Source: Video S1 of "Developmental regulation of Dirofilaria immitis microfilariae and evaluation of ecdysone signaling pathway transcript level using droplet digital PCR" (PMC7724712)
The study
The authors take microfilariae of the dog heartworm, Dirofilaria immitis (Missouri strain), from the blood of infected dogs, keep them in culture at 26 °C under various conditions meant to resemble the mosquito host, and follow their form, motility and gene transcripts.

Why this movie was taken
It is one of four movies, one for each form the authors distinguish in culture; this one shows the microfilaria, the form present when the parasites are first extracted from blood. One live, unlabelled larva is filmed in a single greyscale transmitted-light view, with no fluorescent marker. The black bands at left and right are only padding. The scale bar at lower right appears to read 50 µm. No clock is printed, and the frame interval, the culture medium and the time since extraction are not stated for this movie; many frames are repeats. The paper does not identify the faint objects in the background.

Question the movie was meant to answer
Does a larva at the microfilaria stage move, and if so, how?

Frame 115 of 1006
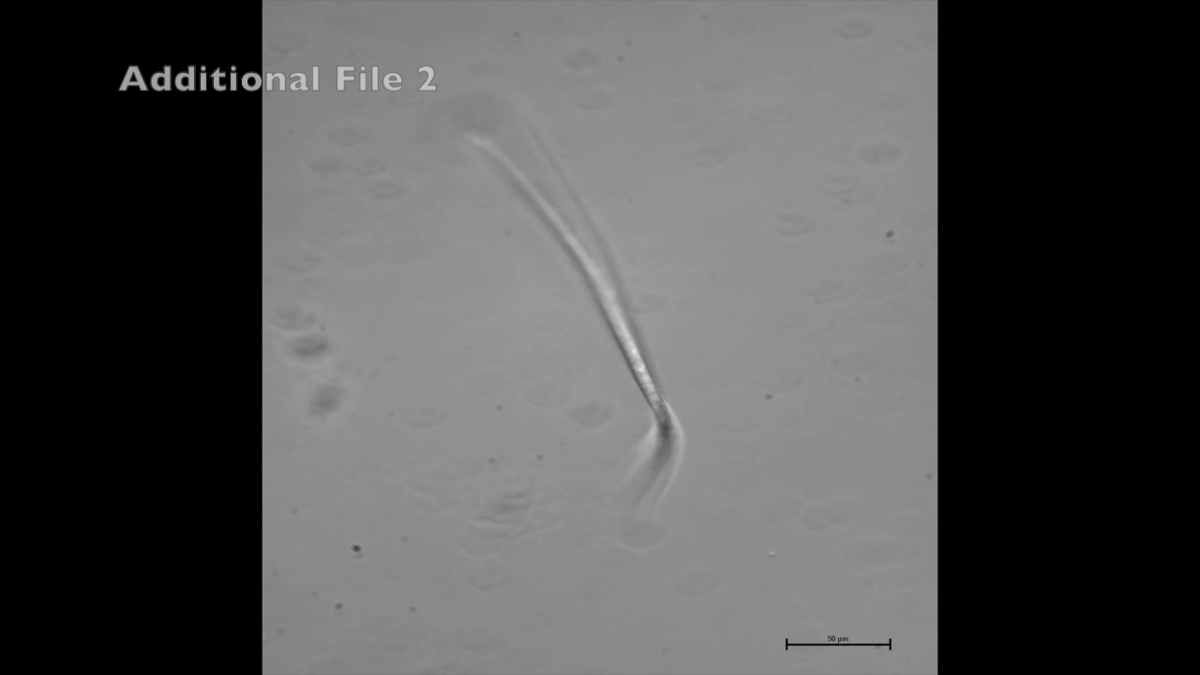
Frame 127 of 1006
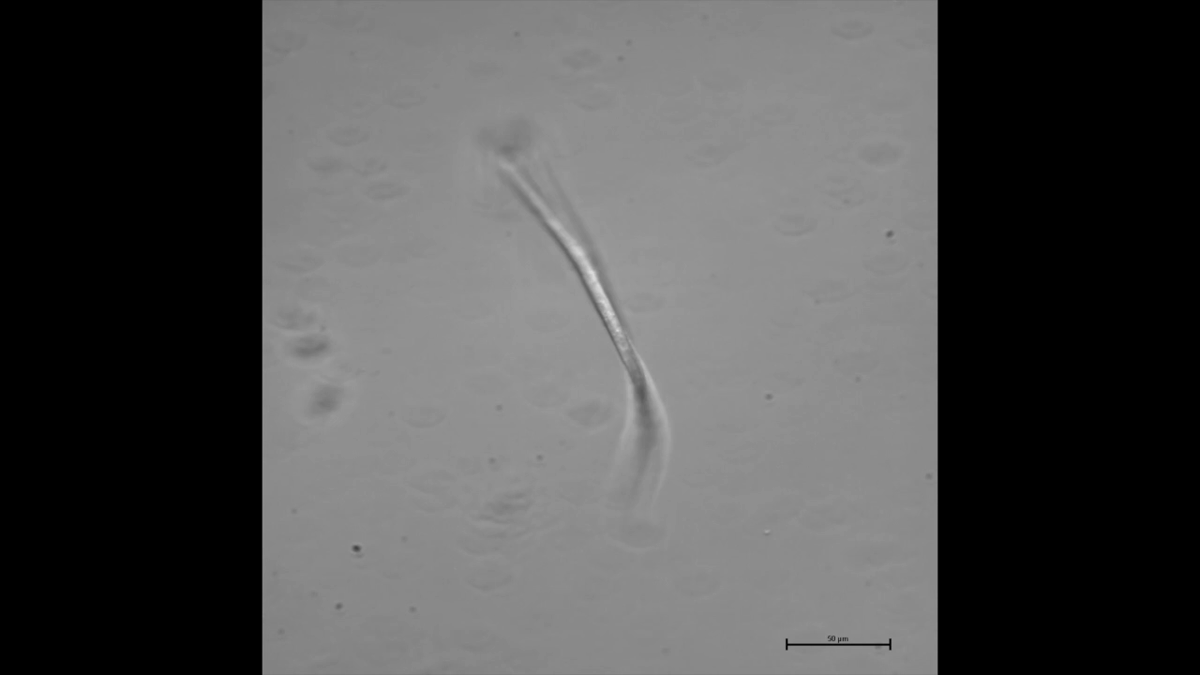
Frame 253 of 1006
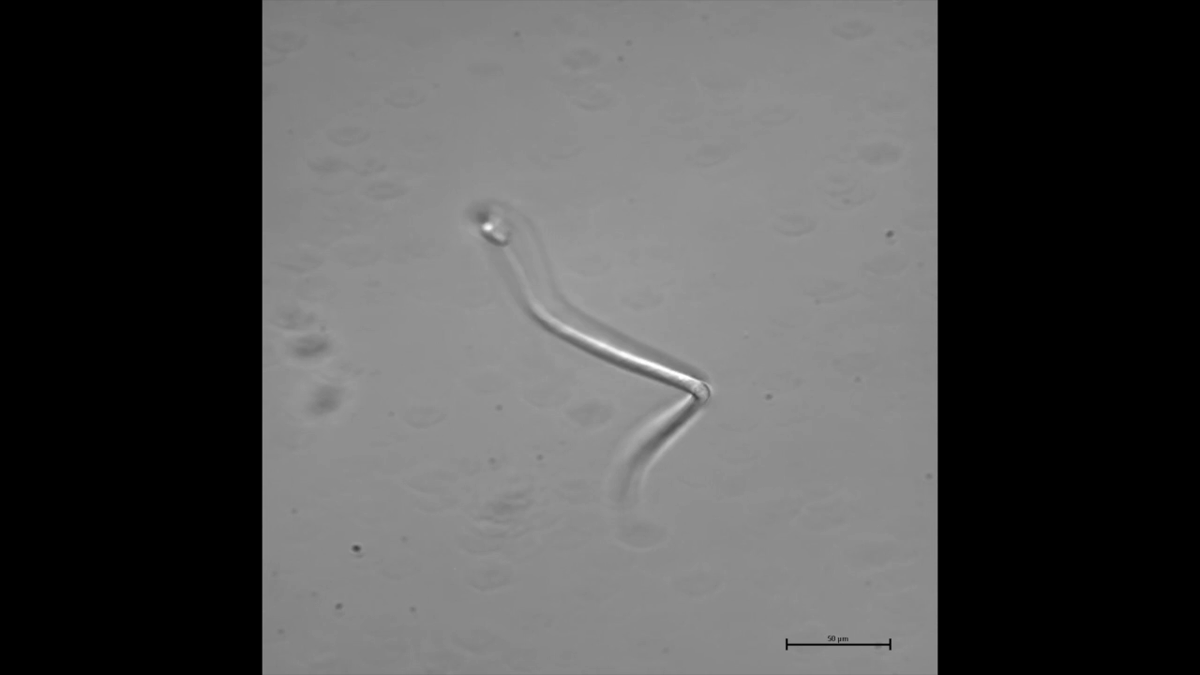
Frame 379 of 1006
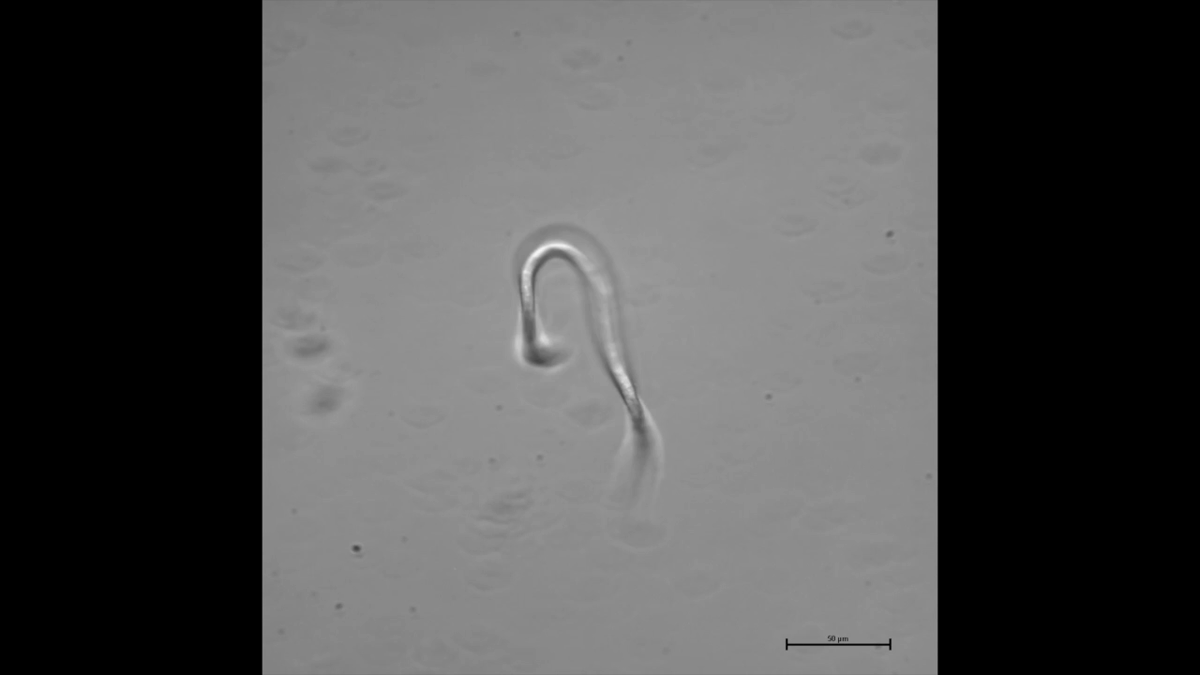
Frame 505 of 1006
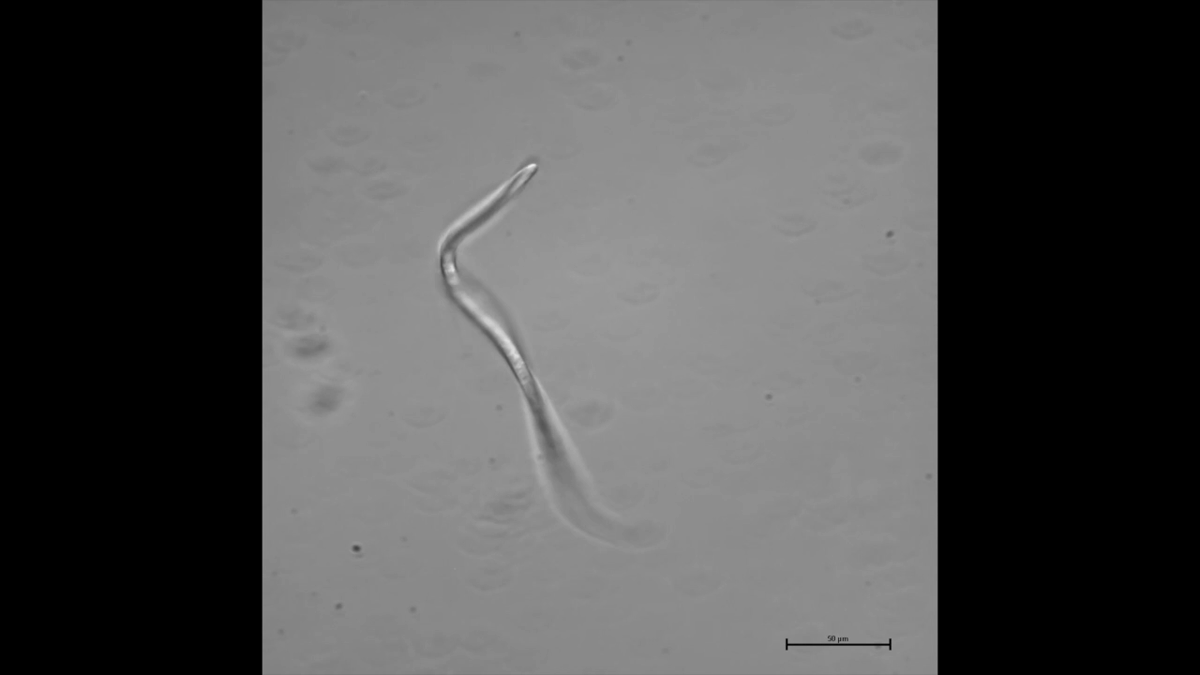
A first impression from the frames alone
The main direction of bend travel switches from outward to inward partway through. Seen: in earlier tracked strokes (29–53, 149–253) bends run from the held end to the free tip. From about frame 269 most run from the free tip toward the hold (347–457, 509–611, 700–745, 923–953), with an outward stroke again at 773–793. Established: C. elegans switches between forward and reverse motor programmes with opposite wave directions. Inference: this larva may have both programmes and hold each for many strokes. Alternatively, tension at the hold may bias where waves start. The background only asks whether and how the stage moves, so two-way waves are an additional result.

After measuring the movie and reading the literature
Young heartworm sends bends both ways along body
One heartworm larva stuck by one end, probably its tail, first sends body bends from the stuck end toward the free end, then mostly the other way, and later shows no clear direction.

A larva stuck by one end cannot travel, so the direction in which bends pass along its body is the best sign of which way it is trying to go. The first reader proposed that bends run outward from the hold early in the movie and inward later. All that follows concerns one larva; nothing here tests the cause.

The recording can bear the test: each image is shown three times at regular spacing, and the background neither drifts nor changes focus. I traced the body in all 336 images and followed bends. Of 27 lasting tracks, 8 start before frame 269: 3 run outward, none inward, 5 are unclear. Of 19 later ones, 10 run inward, 1 outward, 8 are unclear. A bend that truly travels should gain on one end while losing on the other. Two of the 3 early outward tracks do so, and all 10 inward ones, though one lies in a badly traced loop.

A direction index was compared with a null that keeps each shape's rhythm but removes consistent travel. Two early windows exceed it outward (+0.07, p=0.03; +0.17, p=0.02). Three middle windows, 345-700, exceed it inward (-0.09 to -0.20). The other five of ten do not, including 769-800 and everything after 800. Only the two strongest inward windows would survive correction. The proposed return outward at 773-793, and inward dominance to 964, are therefore not supported. In tip-anchored coordinates the first window is -0.02, and the part near the hold shows no robust change.

The free end is blunt, and a thin thread joins the held end to a static disc; the paper's images show a whip tail and blunt head. The hold is thus probably the tail, the early strokes backward type, and the inward epoch ordinary forward-type bending. This is inference.

The chief rival is pose. The free half is defocused early, comes into focus at 345-769 and leaves focus again; focus and direction correlate at r=-0.83. Tilt may bias which bends are seen, or stroke direction may cause the tilt. One view cannot decide.

The pre-sausage larva, held by its head, shows only tail-to-head bends where traceable; two other movies are not tests.

The paper reports 'vigorous serpentine movements' and percentages motile, not direction. Forward and reverse movement is in print for Brugia malayi microfilariae, and opposite waves for C. elegans. This is one further example of a known behaviour. Several larvae with marked heads, filmed in depth before and after release, would settle it.

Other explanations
1. Change of 3-D pose or visibility as the main cause of the epoch pattern (about 30 %). The free half gave signal 9.5-11.8 in the windows before 345, 19.6-22.2 at 345-769, 6.9-8.0 at 769-870, 14.7 after. Across the ten windows this correlates with direction at r=-0.83 (windows not independent). Background focus was fixed, so the larva itself moved in depth. For: the tight link. Against: foreshortening does not easily make a bend gain on one end while losing on the other. Pose may also follow from stroke direction; one view cannot decide.

2. Tension or reflection at the hold decides where bends start (about 10 %). For: the near-hold outward track at 683-745. Against: the hold looks the same throughout. Not testable without release.

3. Tracing error (about 5 %): individual strokes agree by eye, but loops and the late part are uncertain.

4. Repeated or dropped frames (under 2 %): rejected by the regular one-in-three pattern. Splicing in reversed order was not tested directly.

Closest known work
Nearest: PMC11161659 (opened at passages), Brugia malayi microfilariae on agar: midline tracking with forward and reverse head movement labelled in six videos. Same: a filarial microfilaria showing both directions. Differs: other species, on agar, head motion not bend travel; it says wave velocity and curvature maps have not been extracted for B. malayi, and reports no sharp turns with body reversals. Left as new: bend-direction measurement in one tethered D. immitis microfilaria.

PMC5780044 (opened at passages), C. elegans: forward = anterior-to-posterior and backward = posterior-to-anterior propagation, with different oscillators; head and tail can uncouple after ablation. Differs: species, and causal neural evidence.

PMC5688452 (opened by keyword), D. immitis microfilaria motility scored by computer; no passage on wave direction found.

PMC8253844 and PMC6173582 (not opened; search hits): C. elegans locomotor circuits.

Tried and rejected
First midline tracer with a wrong hold point: discarded. Frame repeats as cause: rejected. Stage drift and refocusing: rejected. Switch lasting to frame 964 and outward return at 773-793: not supported. Near-hold zone alone: no robust early/late difference. Pre-sausage: no switch in the traceable part. Ten literature searches found no wave-direction study in D. immitis.

